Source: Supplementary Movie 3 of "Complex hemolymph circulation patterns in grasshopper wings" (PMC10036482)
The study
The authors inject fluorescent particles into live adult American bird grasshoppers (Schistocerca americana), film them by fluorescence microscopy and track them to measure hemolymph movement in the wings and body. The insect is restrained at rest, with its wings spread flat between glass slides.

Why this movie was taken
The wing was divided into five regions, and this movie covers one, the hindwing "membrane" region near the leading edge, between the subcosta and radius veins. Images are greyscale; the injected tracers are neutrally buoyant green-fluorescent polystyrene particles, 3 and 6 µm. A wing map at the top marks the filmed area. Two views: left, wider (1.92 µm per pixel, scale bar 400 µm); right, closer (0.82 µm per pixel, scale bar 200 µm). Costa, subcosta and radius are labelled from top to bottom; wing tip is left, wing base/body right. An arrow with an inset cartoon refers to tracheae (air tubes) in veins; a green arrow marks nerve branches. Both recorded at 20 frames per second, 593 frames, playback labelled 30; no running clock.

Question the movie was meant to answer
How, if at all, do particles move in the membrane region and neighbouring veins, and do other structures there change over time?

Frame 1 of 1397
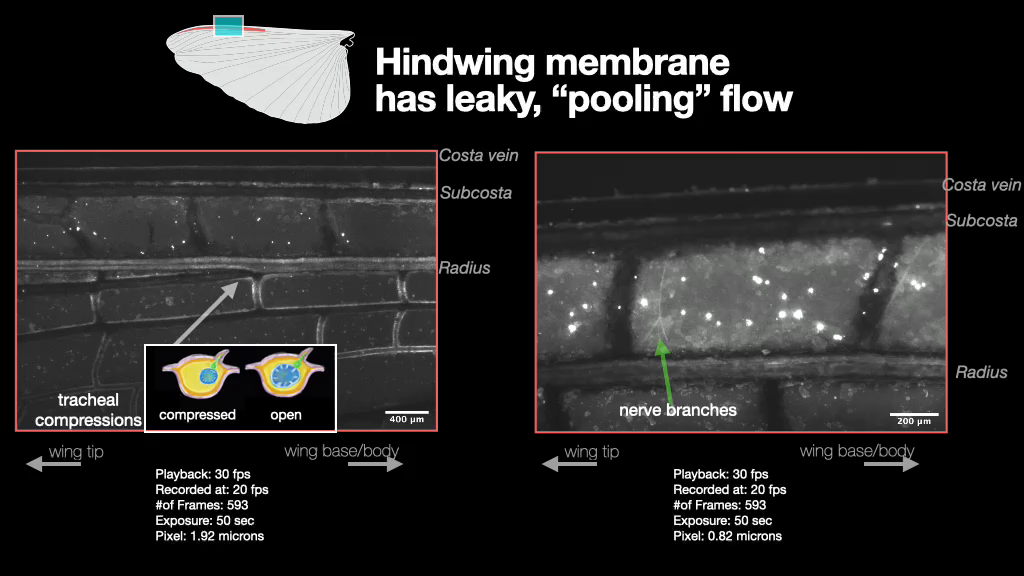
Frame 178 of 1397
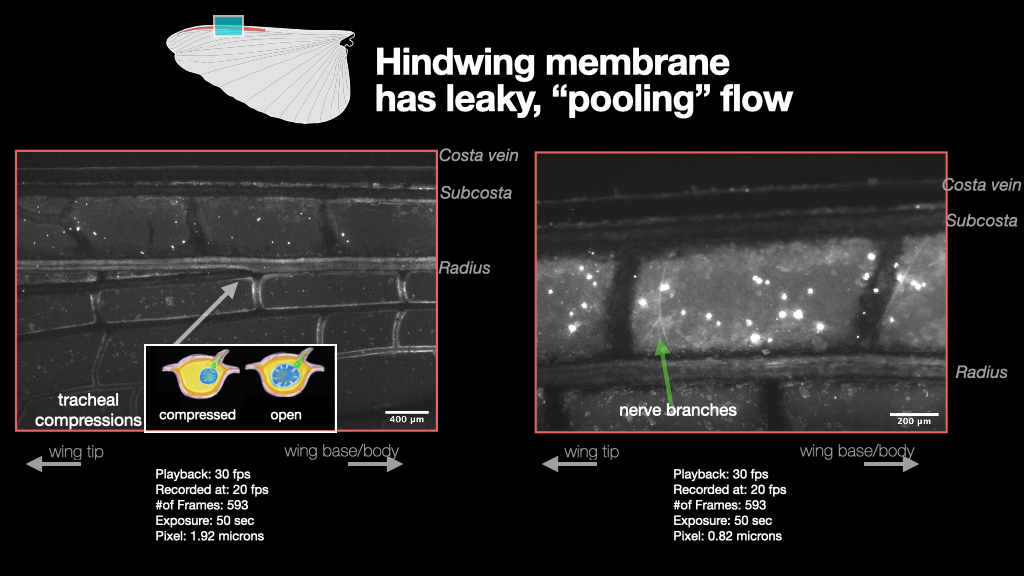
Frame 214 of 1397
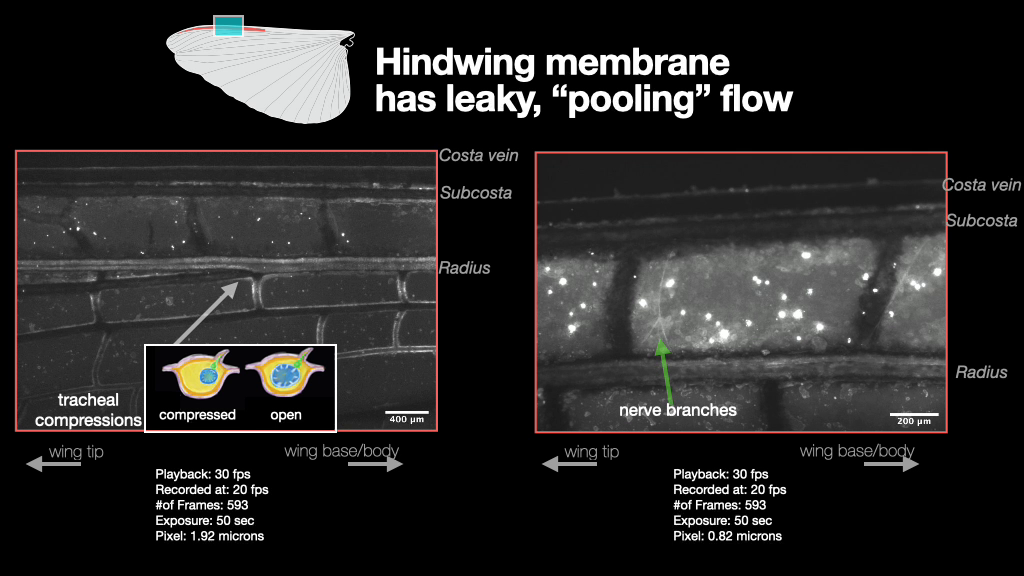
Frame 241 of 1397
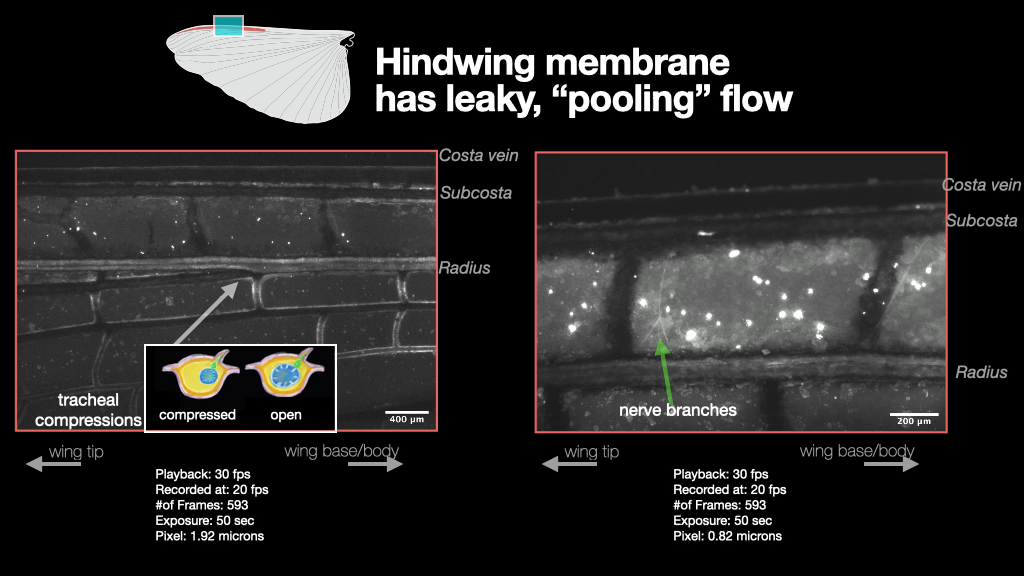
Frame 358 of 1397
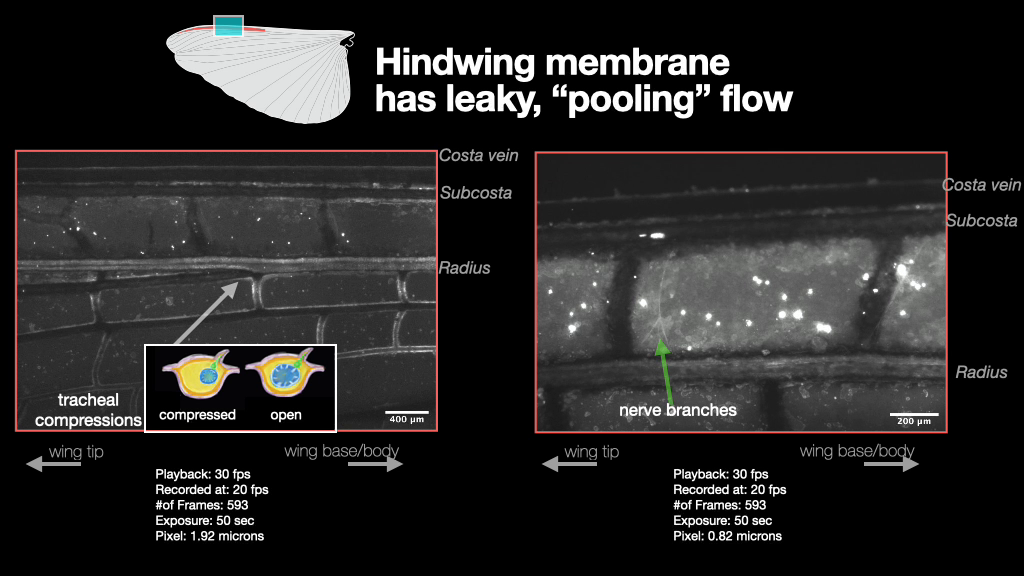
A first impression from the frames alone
Sinus flow is slow at the tissue jolt and fastest about 2 s later, so the sinus may be emptied by vein recoil and not filled by the pulse. Seen: margin tracers slow around the jolts and run fastest roughly 2 s later, while tracers in the subcosta turn tipward at several jolts and then run baseward. In the last second, outlet tracers leave just as the baseward swing begins. Inference: the jolt may raise pressure at the subcosta outlet and hold up drainage, and the later baseward flow then draws the sinus down. A compliant, high-resistance sinus that delays the pulse is the alternative. Either would mean the membrane is perfused in a different phase from the veins.

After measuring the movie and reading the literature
Wing pocket fills on pulse, drains afterwards
In one panel of one resting grasshopper's hindwing, tracer particles in the blood shot in at one corner at four of six strong pulses and mostly left at the opposite corner more than a second after a pulse began, so the pulse does help fill the panel, contrary to the first reader's idea.

What could not be tested comes first: pressure, panel volume and compliance were not measured, and the lag test meant to separate suction from delay came out weak and mixed. The account below therefore rests on timing in one panel of one animal.

In the membrane region of the grasshopper hindwing, hemolymph leaks from veins into a flat pocket. The first reader saw edge tracers slow at each tissue jolt and run fastest about 2 s later, and proposed that vein recoil empties the pocket and the pulse does not fill it.

The film is one 29.65 s recording that loops, so only its first 593 frames count. I located jolts by registration and tracked the moving tracers.

The slowing holds at the upper, subcosta-side edge (14 tracks): about 20 um/s at 0.5-1 s after onset against 160-175 um/s at 1.5-3 s, circular-shift p about 0.01. At the radius-side edge (13 tracks) it is weak and not significant (p = 0.06-0.22). The upper edge also broke the rule twice: it sped up at once at the 1.55 s jolt and was fast just after a weak shift at 27.2 s.

The interpretation is half right. All eight datable exits at the upper-left corner came at least 1.35 s after a listed jolt; counting the weak 27.2 s shift makes it seven of eight. That fits drainage when the subcosta swings back. But four of six entries at the lower-right corner came 0.15-0.3 s after a jolt, at four of the six sharp jolts, and show as streaks in frames 124 and 295. The other two came between pulses. So in this panel the pulse does help to fill. A pocket filled at one corner on the pulse and released at the other when vein pressure falls is my preferred reading, at about 60%; the pressures are inferred.

The delay did not repeat. In the wide view, membrane tracers surge tipward with the jolt and run back fastest by 0.75-1.0 s, with net baseward flow. In two forewing panels of Movie 2, one radius-side tracer each responded within about half a second, opposite to the subcosta, although three entries during the pulse were seen. Movie 4 had too few membrane tracers.

The paper reports leaky, pulsatile flow and pulses driving flow into the membrane; the text and Figs 3 and 4 give no phase or fill-and-empty timing. Figs 1, 2 and 5 were read as captions only. The nearest outside case is hemolymph drawn through butterfly scent pads by a wing heart. What is left as new is the timing at two corners of one panel, which is modest.

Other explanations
1. Pure suction by vein recoil, no pulse filling, about 10%. For: exits and fast upper-margin flow late; tracers further along peak earlier. Against: four of six lower-right entries at 0.15-0.3 s after a jolt, as fast streaks.
2. Pure resistance-compliance delay with no outlet effect, about 18%. For: order crossvein, lower margin, upper margin. Against: upper margin stops or reverses at 0.5-1 s; lag does not grow with distance inside the panel. The data do not exclude a mixture with the best explanation.
3. Wall sticking and release sets the apparent phase, about 10%. For: several tracers pause for seconds, two in the lower margin at 20-26 s. Against: removing stuck episodes leaves the upper-margin effect (p = 0.011).
4. Image shift or looped frames, about 2%: 2 um shift against tens to hundreds of um; loop removed.

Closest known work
Nearest: PMC10036482 (source, opened): same sinus, leaky and pulsatile flow, pulsatility driving flow into the membrane. Left as new: the timing, that is entry at the pulse and exit in the return phase, at opposite corners of one panel.
PMC6987309 (opened, passages): butterfly scent pads; hemolymph spreads through the pocket between membranes and drains to a vein, drawn one way by a local wing heart, mean speed plotted over time. Same: perfused membrane pocket, suction drainage. Differs: local pump, no phase against a reversing vein.
PMC8444497 (opened, passages): tidal flow in lepidopteran veins with tracheal change; no sinus.
PMC4094452 and PMC6465363: abstracts only, not opened; appendage pumping and hemocoel pressure, no wing sinus.
Eight searches found nothing on phase lag in a wing sinus; they cover only titles and abstracts of open papers.

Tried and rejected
Loop replication: later frames repeat the first pass. Jolt shift as the cause of slowing: too small. Stuck tracers as the whole effect: removed, effect stays in the upper margin. Lag gradient as a clean test of the models: weak and mixed. Right-hand neighbouring cell: 2-3 tracers per margin, too few. Wide-view radius tracks: noisy fragments, not used; the kymograph shows tipward excursions at jolts. Movie 4 membrane: too few tracers. Inlet permutation p in a check not relied on: its hand list left out two slow entries and included one unconfirmed event. Exit window in a check was chosen after seeing the data.

